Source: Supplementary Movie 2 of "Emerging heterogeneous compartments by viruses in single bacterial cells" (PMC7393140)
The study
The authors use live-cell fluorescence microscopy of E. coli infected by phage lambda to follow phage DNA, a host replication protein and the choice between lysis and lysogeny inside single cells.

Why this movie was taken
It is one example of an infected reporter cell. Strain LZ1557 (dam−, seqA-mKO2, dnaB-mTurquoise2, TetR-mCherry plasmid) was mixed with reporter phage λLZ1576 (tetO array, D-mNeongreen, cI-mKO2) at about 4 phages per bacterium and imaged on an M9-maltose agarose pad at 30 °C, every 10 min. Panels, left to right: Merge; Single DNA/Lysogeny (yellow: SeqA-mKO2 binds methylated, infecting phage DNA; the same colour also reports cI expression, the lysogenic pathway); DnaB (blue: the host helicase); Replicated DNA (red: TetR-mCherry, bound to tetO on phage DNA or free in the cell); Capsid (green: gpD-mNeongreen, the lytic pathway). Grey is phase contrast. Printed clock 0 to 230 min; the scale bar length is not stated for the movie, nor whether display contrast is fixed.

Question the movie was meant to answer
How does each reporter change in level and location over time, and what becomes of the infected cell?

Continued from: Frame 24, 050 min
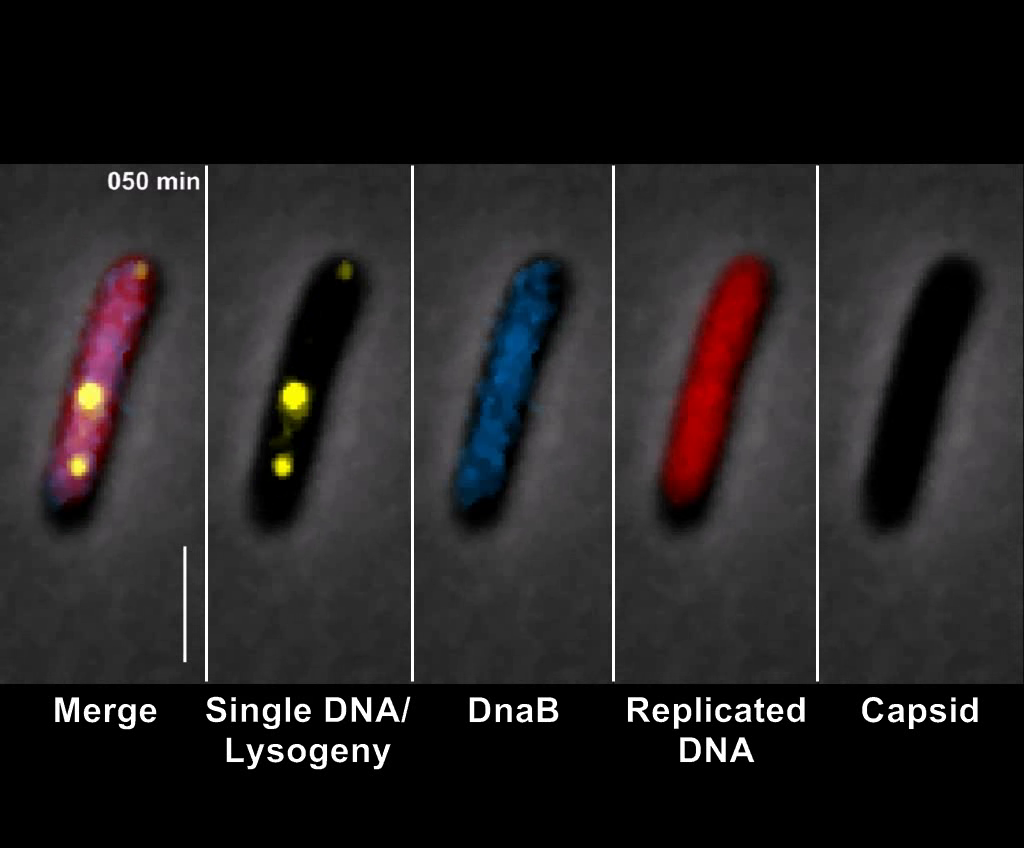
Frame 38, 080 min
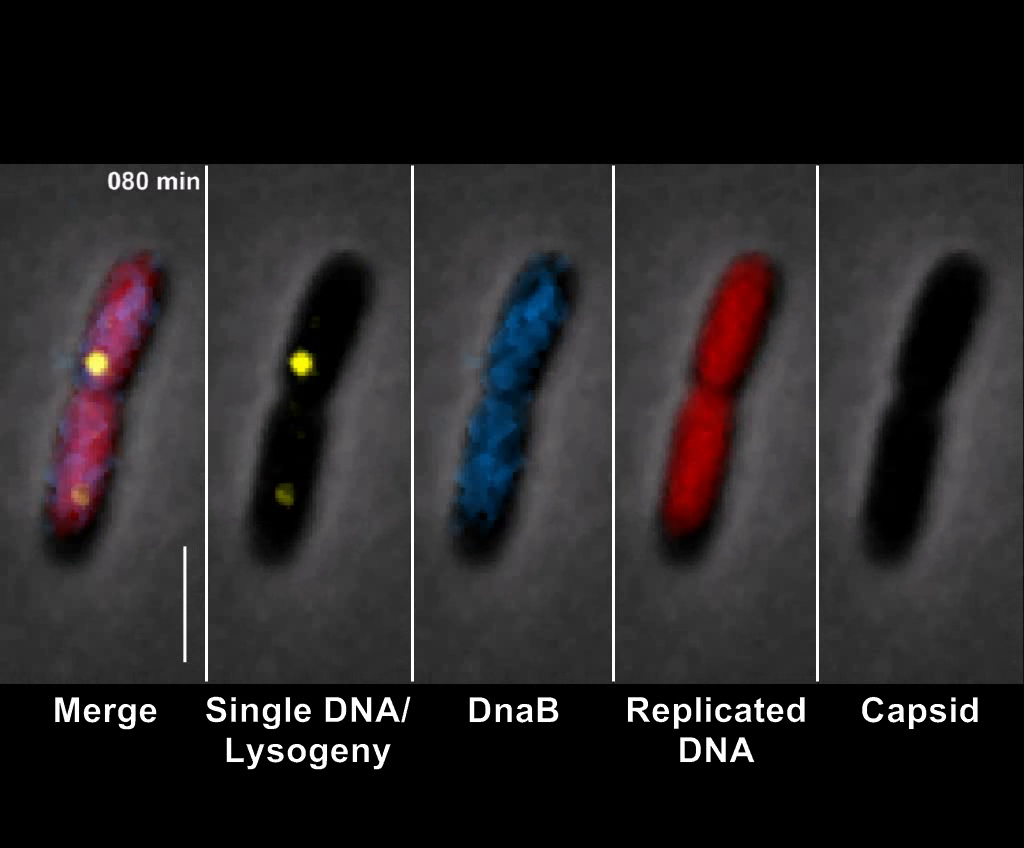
The infected cell is dividing, so phage infection has not stopped host growth or septation. It kept lengthening, a midcell constriction was visible by 070 min, and it is deeper now. TetR dips at the constriction, as expected where the cytoplasm narrows, but whether the halves have sealed is unclear. Known lambda lytic expression includes Kil, which blocks FtsZ, so division fits weak or absent lytic activity but does not establish lysogeny.

SeqA-marked phage DNA lies in both halves: a bright focus beside the constriction in one and a dim focus toward the pole in the other. Each daughter would inherit methylated phage DNA if division finishes now. The dim focus was bright at 070 min, so focus brightness is a poor count of genomes. The weak polar focus lasted through 060 min and then disappeared, weakening my idea that it was confined there.

DnaB stays patchy without a lasting match to SeqA, TetR forms no cluster, gpD is undetectable, and no cell-wide mKO2 signals cI expression. Neither fate is evident.

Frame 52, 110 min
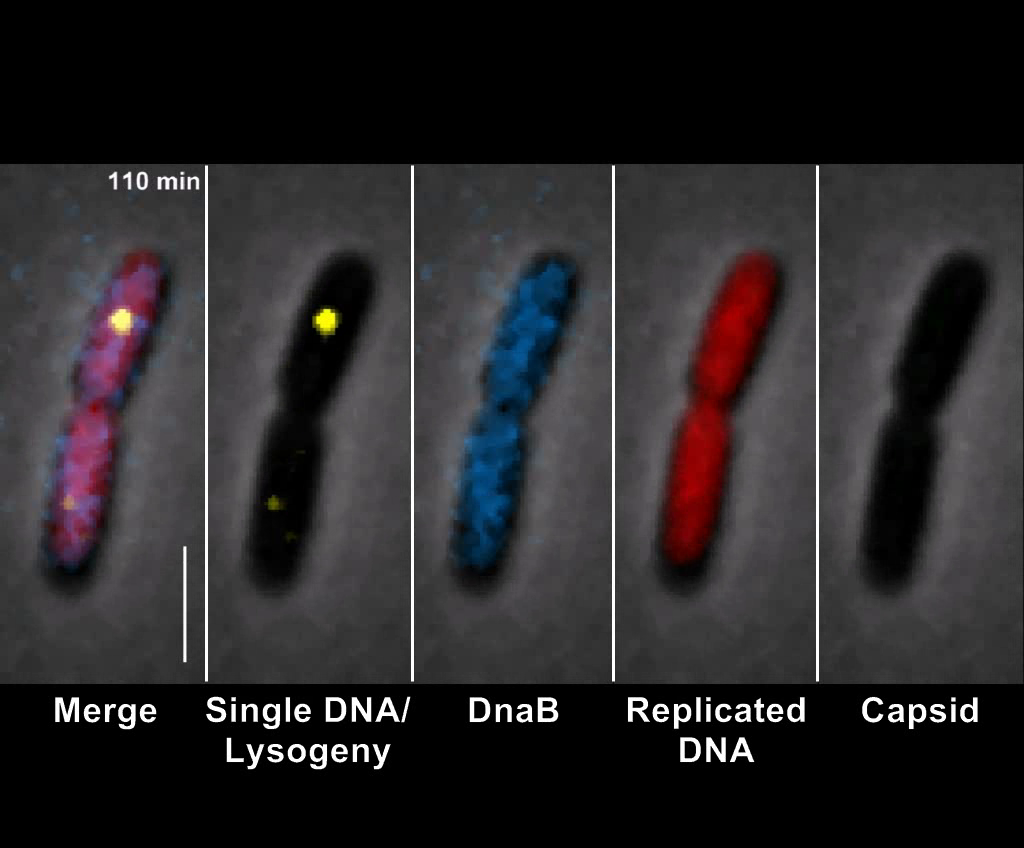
The infected cell keeps growing and dividing, and its phage DNA is being parted unevenly between the future daughters. The cell is about a tenth longer and the waist is narrower, but the TetR halves still meet there, so cytoplasmic separation is unproven.

The bright SeqA focus crossed its half from one edge to the other by 090 min, then moved away from the septum to about mid-half by 100 min and has stayed near there. Remaining one compact, bright unit while moving suggests that several methylated strands or much SeqA travel together. In the other half, the focus brightened at 090 min, became elongated at 100 min and is now a small, weak spot. Movement out of the focal plane or loss of bound SeqA could explain this, so inheritance there is less certain.

DnaB now shows speckle outside the cell too, suggesting stretched contrast, so its level cannot be compared over time. It has no clear match to SeqA. TetR forms no cluster, and neither gpD nor cell-wide mKO2 signals a fate.

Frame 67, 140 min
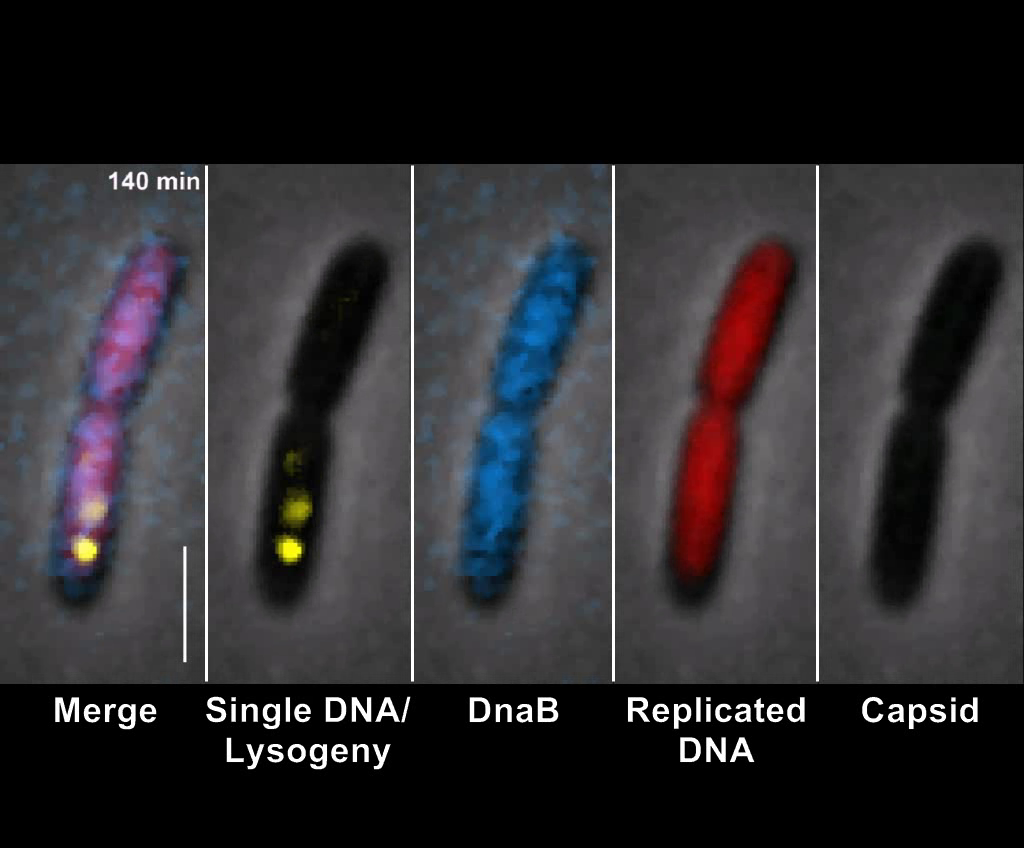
The dividing cell's visible SeqA-marked phage DNA has shifted to the half that held only a weak spot, so my 110 min reading of uneven inheritance favouring the other half was premature. At 120 min the first half's bright focus was dimmer, with faint SeqA beside it, while the other half showed two foci. By 130 min the first focus was gone and the other half had one very bright focus with a shoulder. That half now holds a bright focus near its pole, a dimmer one beside it and a faint patch toward the septum.

Transfer through a still-open septum is possible but was not seen. Phage DNA leaving focus in one half and entering it in the other, or SeqA unbinding and rebinding, could look the same.

The cell is about a tenth longer and its halves remain attached; thin TetR signal at the waist leaves separation unproven. DnaB matches no SeqA focus consistently. TetR forms no cluster, and neither gpD nor cell-wide mKO2 indicates a fate.

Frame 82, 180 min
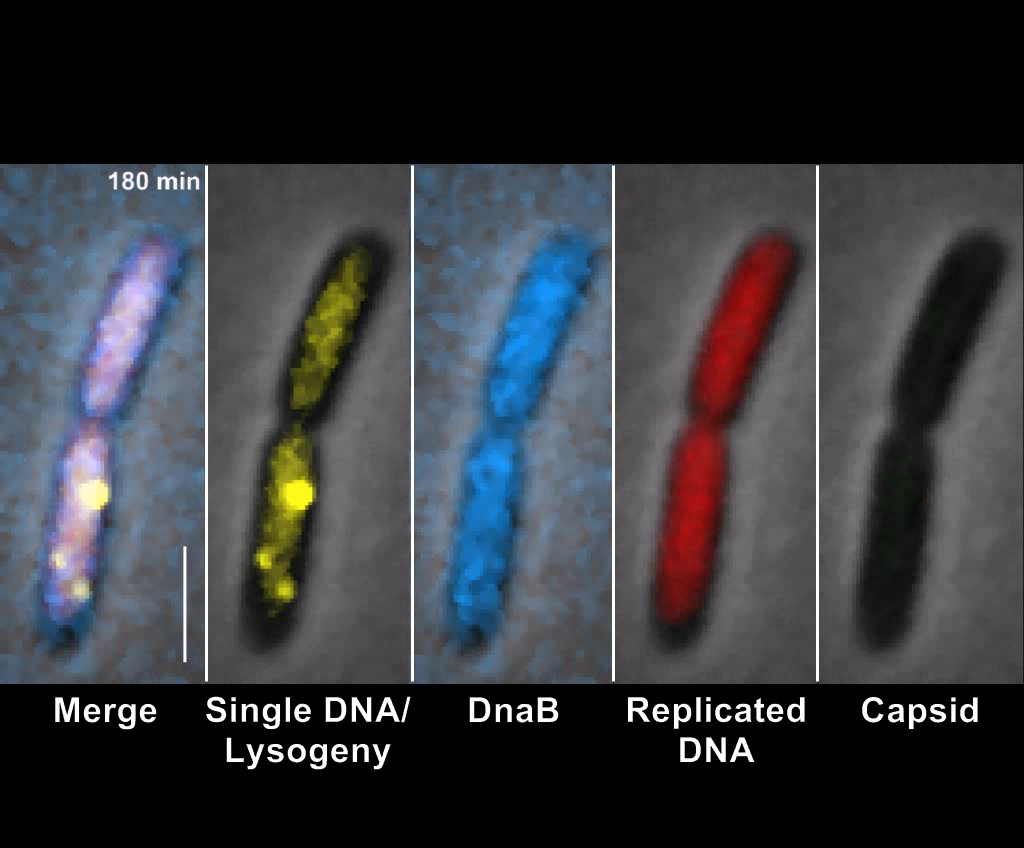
The cell has probably entered the lysogenic program. Diffuse mKO2 appeared faintly in both halves by 150 min, became more extensive at 160 min and now fills much of each half, as expected if the cI operon is being expressed. In the group's earlier reporter phages, mKO2 is made from the cI transcript as a separate protein (PMC5303824). If that holds here, its spread reports cI expression, not where repressor binds. Ordinary SeqA synthesis is an unlikely source, because diffuse SeqA falls in uninfected cells of this strain. However, a lytic cell in this study gains a similar late haze together with strong gpD, so the haze favours lysogeny mainly because gpD shows no convincing rise here.

The half without a distinct SeqA focus brightens too, about as much as the other half away from its foci. It could receive mKO2 through an open septum or express cI from a genome SeqA does not reveal, such as an unmethylated or integrated copy; integration itself is not visible.

In the other half, the bright focus lay near the pole at 160 min and nearer the septum from 170 min, where two weaker polar foci now accompany it. Phage DNA therefore remains mobile. The cell is about a seventh longer and its waist deeper, so growth continues. TetR forms no cluster.

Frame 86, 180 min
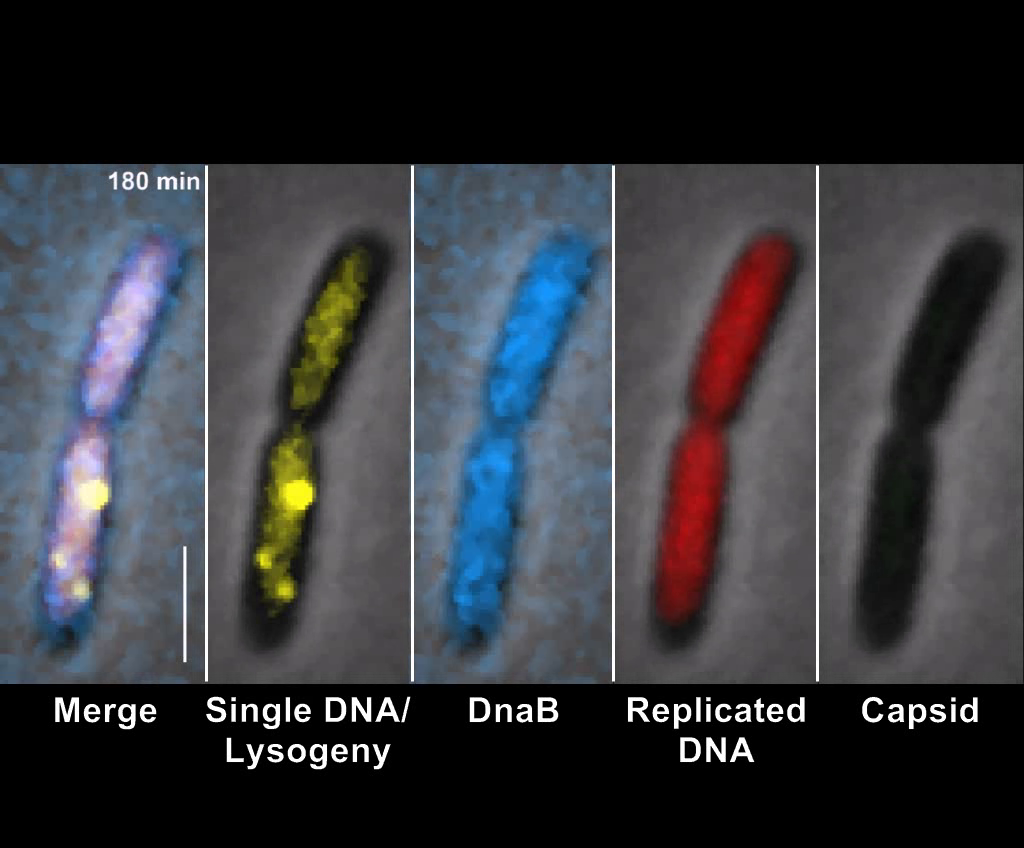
The infected cell has not advanced: the clock still reads 180 min, so the diffuse mKO2 in both halves, the SeqA foci in one half, the deep waist and the clusterless TetR are the same observations again. They say nothing new about whether cI is still being expressed or the phage DNA has stopped moving.

The mKO2 haze fills a narrower zone than TetR in each half. A display cutoff trimming a weak signal at the edges is the simplest cause, and weak SeqA over the nucleoid could add to it. If mKO2 is a separate protein made alongside cI, the zone says nothing about where repressor binds. The bright focus persists beside this haze, so wholesale release of SeqA from it is not the source, but its display looks saturated and could hide a partial loss. A continued rise in both halves while the foci persist would favour cI expression. The barely visible gpD-channel signal in the half with foci is far below that of this study's lytic cells at this clock time, too weak to call lytic expression.

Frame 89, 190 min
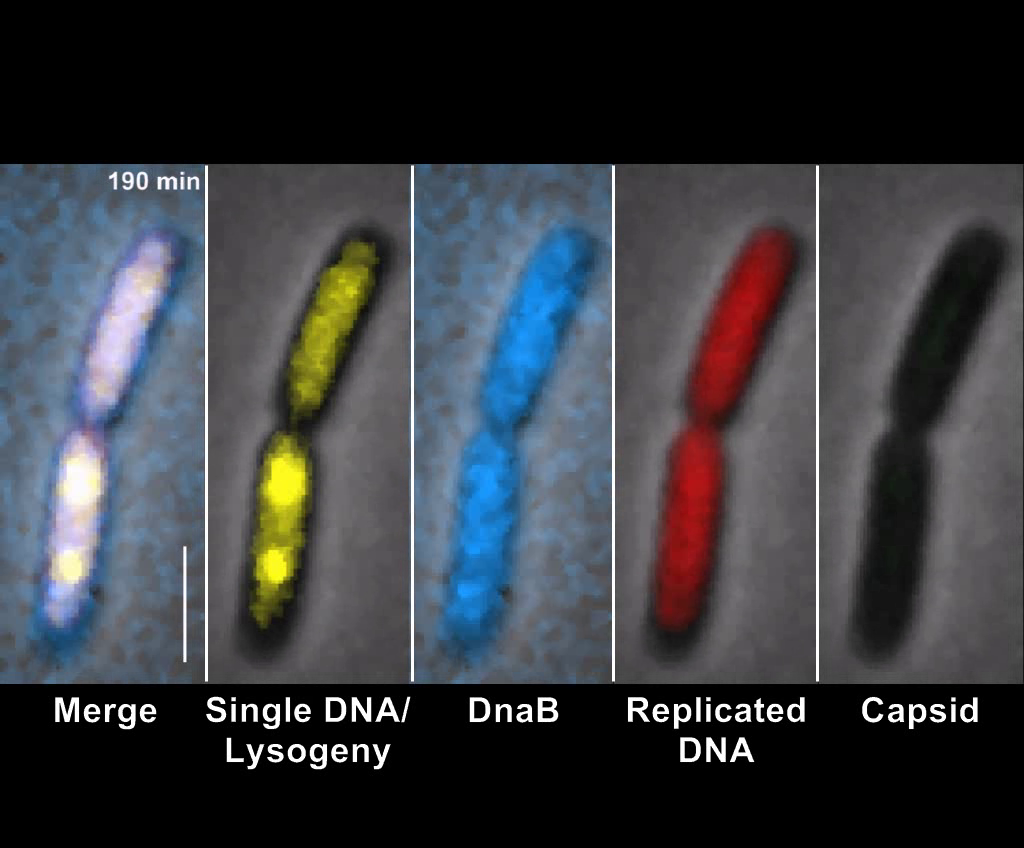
The cell is strengthening its lysogenic response: diffuse mKO2 has risen by more than a third in both halves while the SeqA foci persist, the outcome I said would favour continued cI expression. Release of SeqA from visible phage DNA cannot easily explain this. The haze now reaches closer to the cell edges, so its earlier narrow zone was probably a display cutoff at least in part.

The half with the foci looks brighter overall, but away from the foci the two halves are about equal. Its excess is therefore mostly SeqA on phage DNA and its glare, and gives no sign that more genomes there are expressing cI. Equal levels fit either expression in both halves or mKO2 passing through the narrowing waist. The bright focus now spans most of the cell width, and one stronger focus replaces the two weak polar ones. Those may have come together, or one may have left focus.

TetR thins further at the waist but forms no cluster. DnaB stays patchy, and gpD is still too weak to suggest lysis.

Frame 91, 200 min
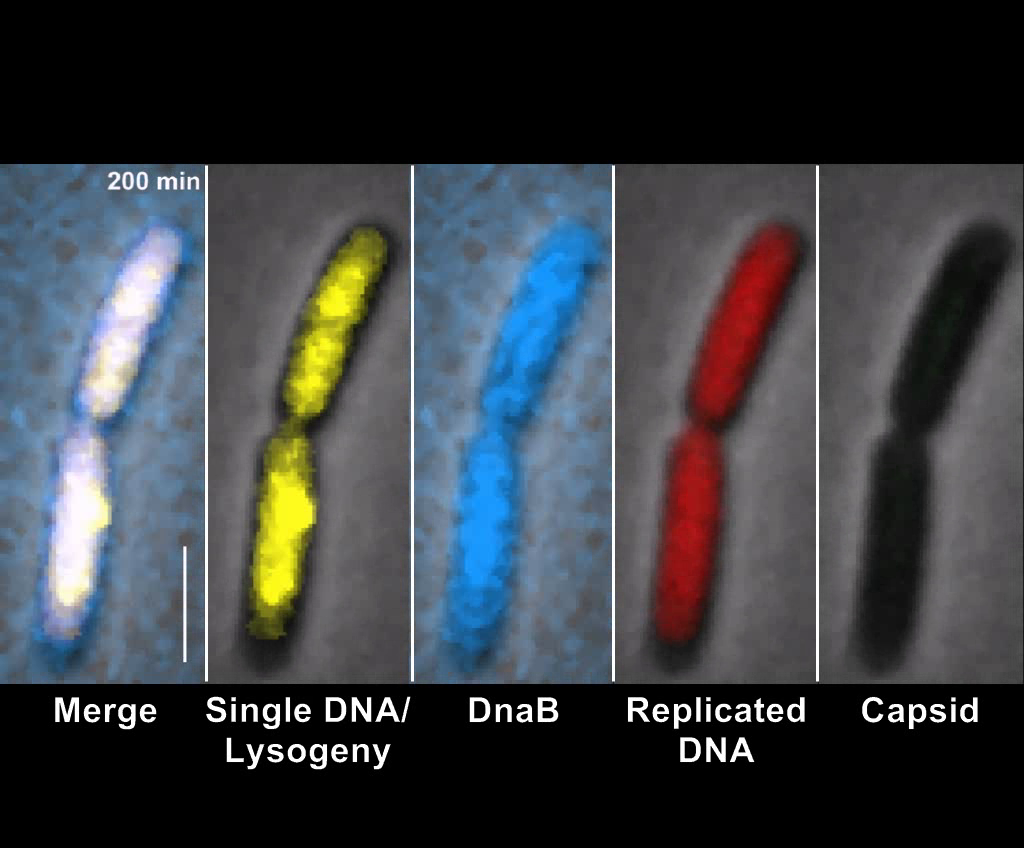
The cell is moving further into the lysogenic program: mKO2 has risen clearly in both halves within 10 min, including the half with no distinct SeqA focus, as continued cI expression would predict. The half with the SeqA foci is brighter in places, but its saturated display mixes SeqA on phage DNA with the lysogenic reporter, so the difference cannot be read as more cI expression.

In the other half, mKO2 gathers into patches on either side of a dimmer gap. A freely diffusing reporter should not do this by itself. SeqA over two separating nucleoid lobes could add such patches, as diffuse SeqA is lobed in uninfected cells of this strain; emerging SeqA foci on phage DNA or uneven display of a noisy signal are alternatives.

The large SeqA focus has probably shifted away from the septum to one edge, and the polar focus now merges with the surrounding signal. Faint mKO2 and TetR still bridge the waist, so separation remains unproven. TetR forms no cluster and gpD shows no rise, so nothing points to lysis.

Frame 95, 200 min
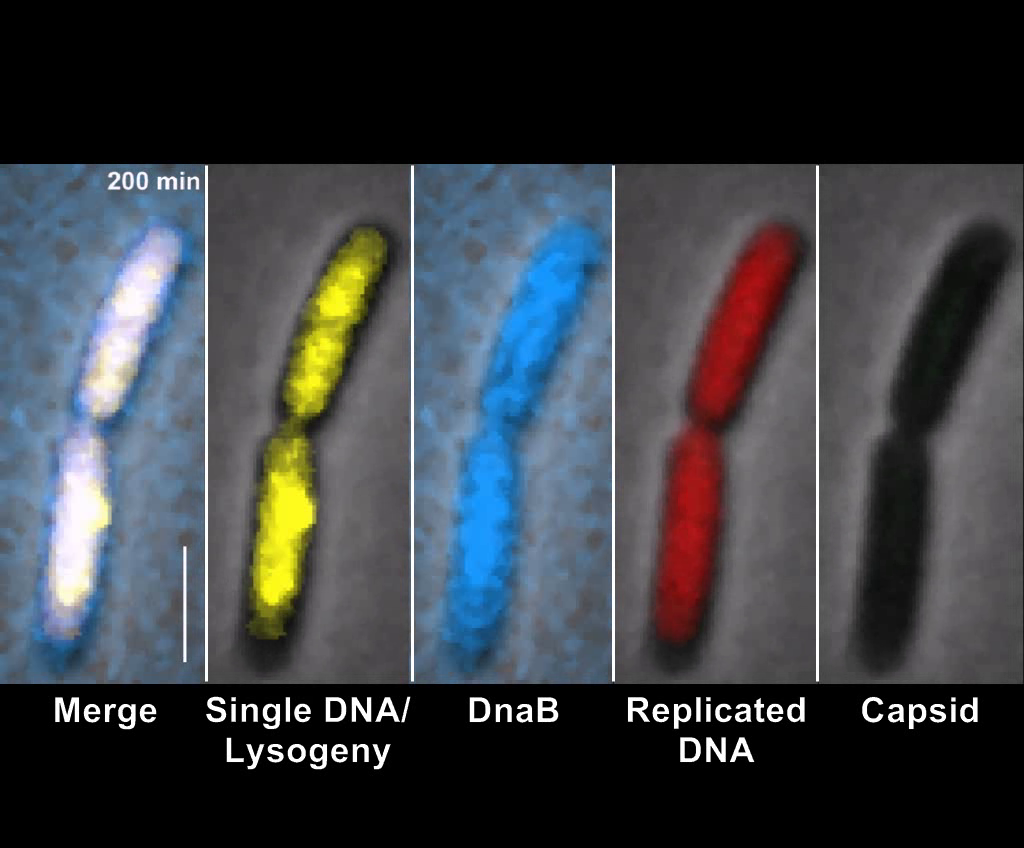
The infected cell has not advanced: the clock still reads 200 min, so no biological time has passed. The strong mKO2 in both halves, the large SeqA focus at one edge of its half, the even TetR and the lack of a gpD rise are the same observations again. They cannot show whether cI is still being expressed or whether the phage DNA has settled.

The faint mKO2 and TetR at the waist are weaker evidence of an open septum than I implied, because blur from two bright, touching halves would also fill a closed gap. The next time point could help with the patches in the half without a distinct focus. Patches that fill in as the whole half brightens would favour a freely spreading lysogenic reporter as the main signal, while compact spots that persist and move would favour SeqA on phage DNA.

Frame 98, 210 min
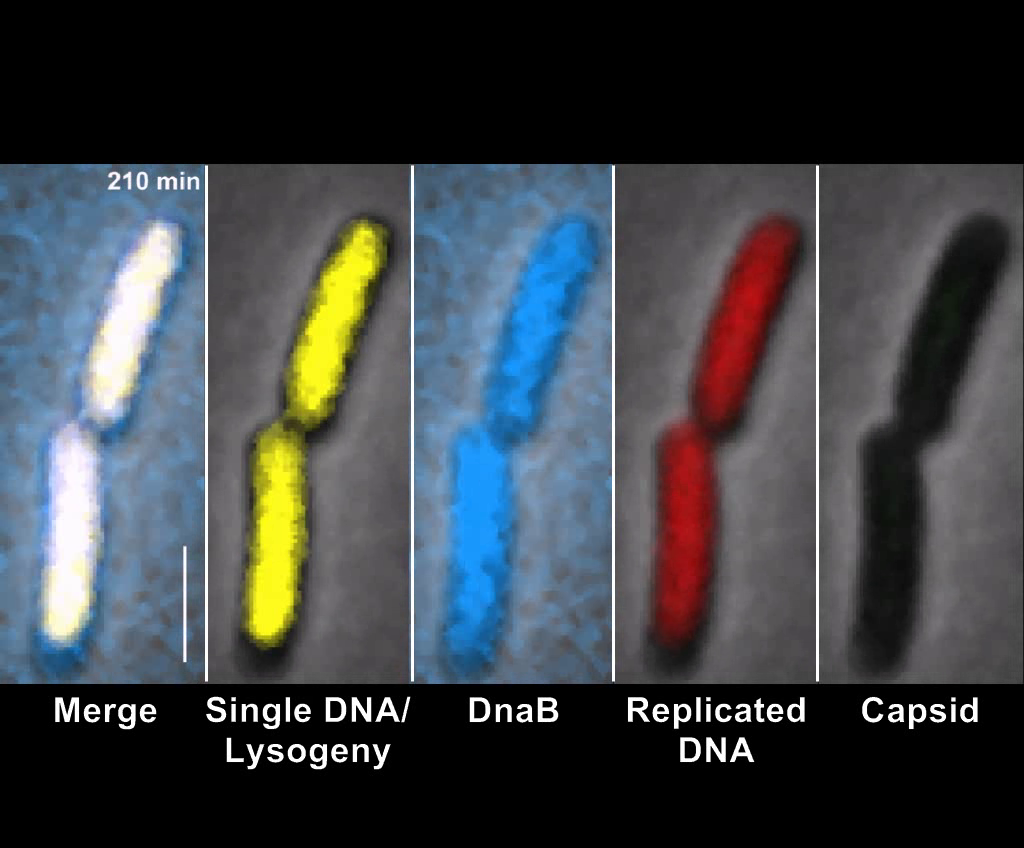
The cell is now strongly lysogenic in both halves, and the two daughters are probably separating. In 10 min mKO2 has gone from patchy to nearly filling each half, while gpD shows no rise and TetR stays diffuse, so cI expression without a lytic program remains the best reading. In lambda, cI can activate its own promoter, which may help sustain this rise; saturated display prevents measuring it.

The half without a distinct SeqA focus is about as bright as the other. Its dim gap has filled and no compact spots have emerged, which favours a freely spreading lysogenic reporter over SeqA on phage DNA as the main source. The large SeqA focus in the other half has moved or been masked.

The daughters' new poles have shifted sideways until their tips lie level with each other, with a thin darker gap in mKO2 between them. This is better evidence for a closed septum than waist brightness was, though not proof.

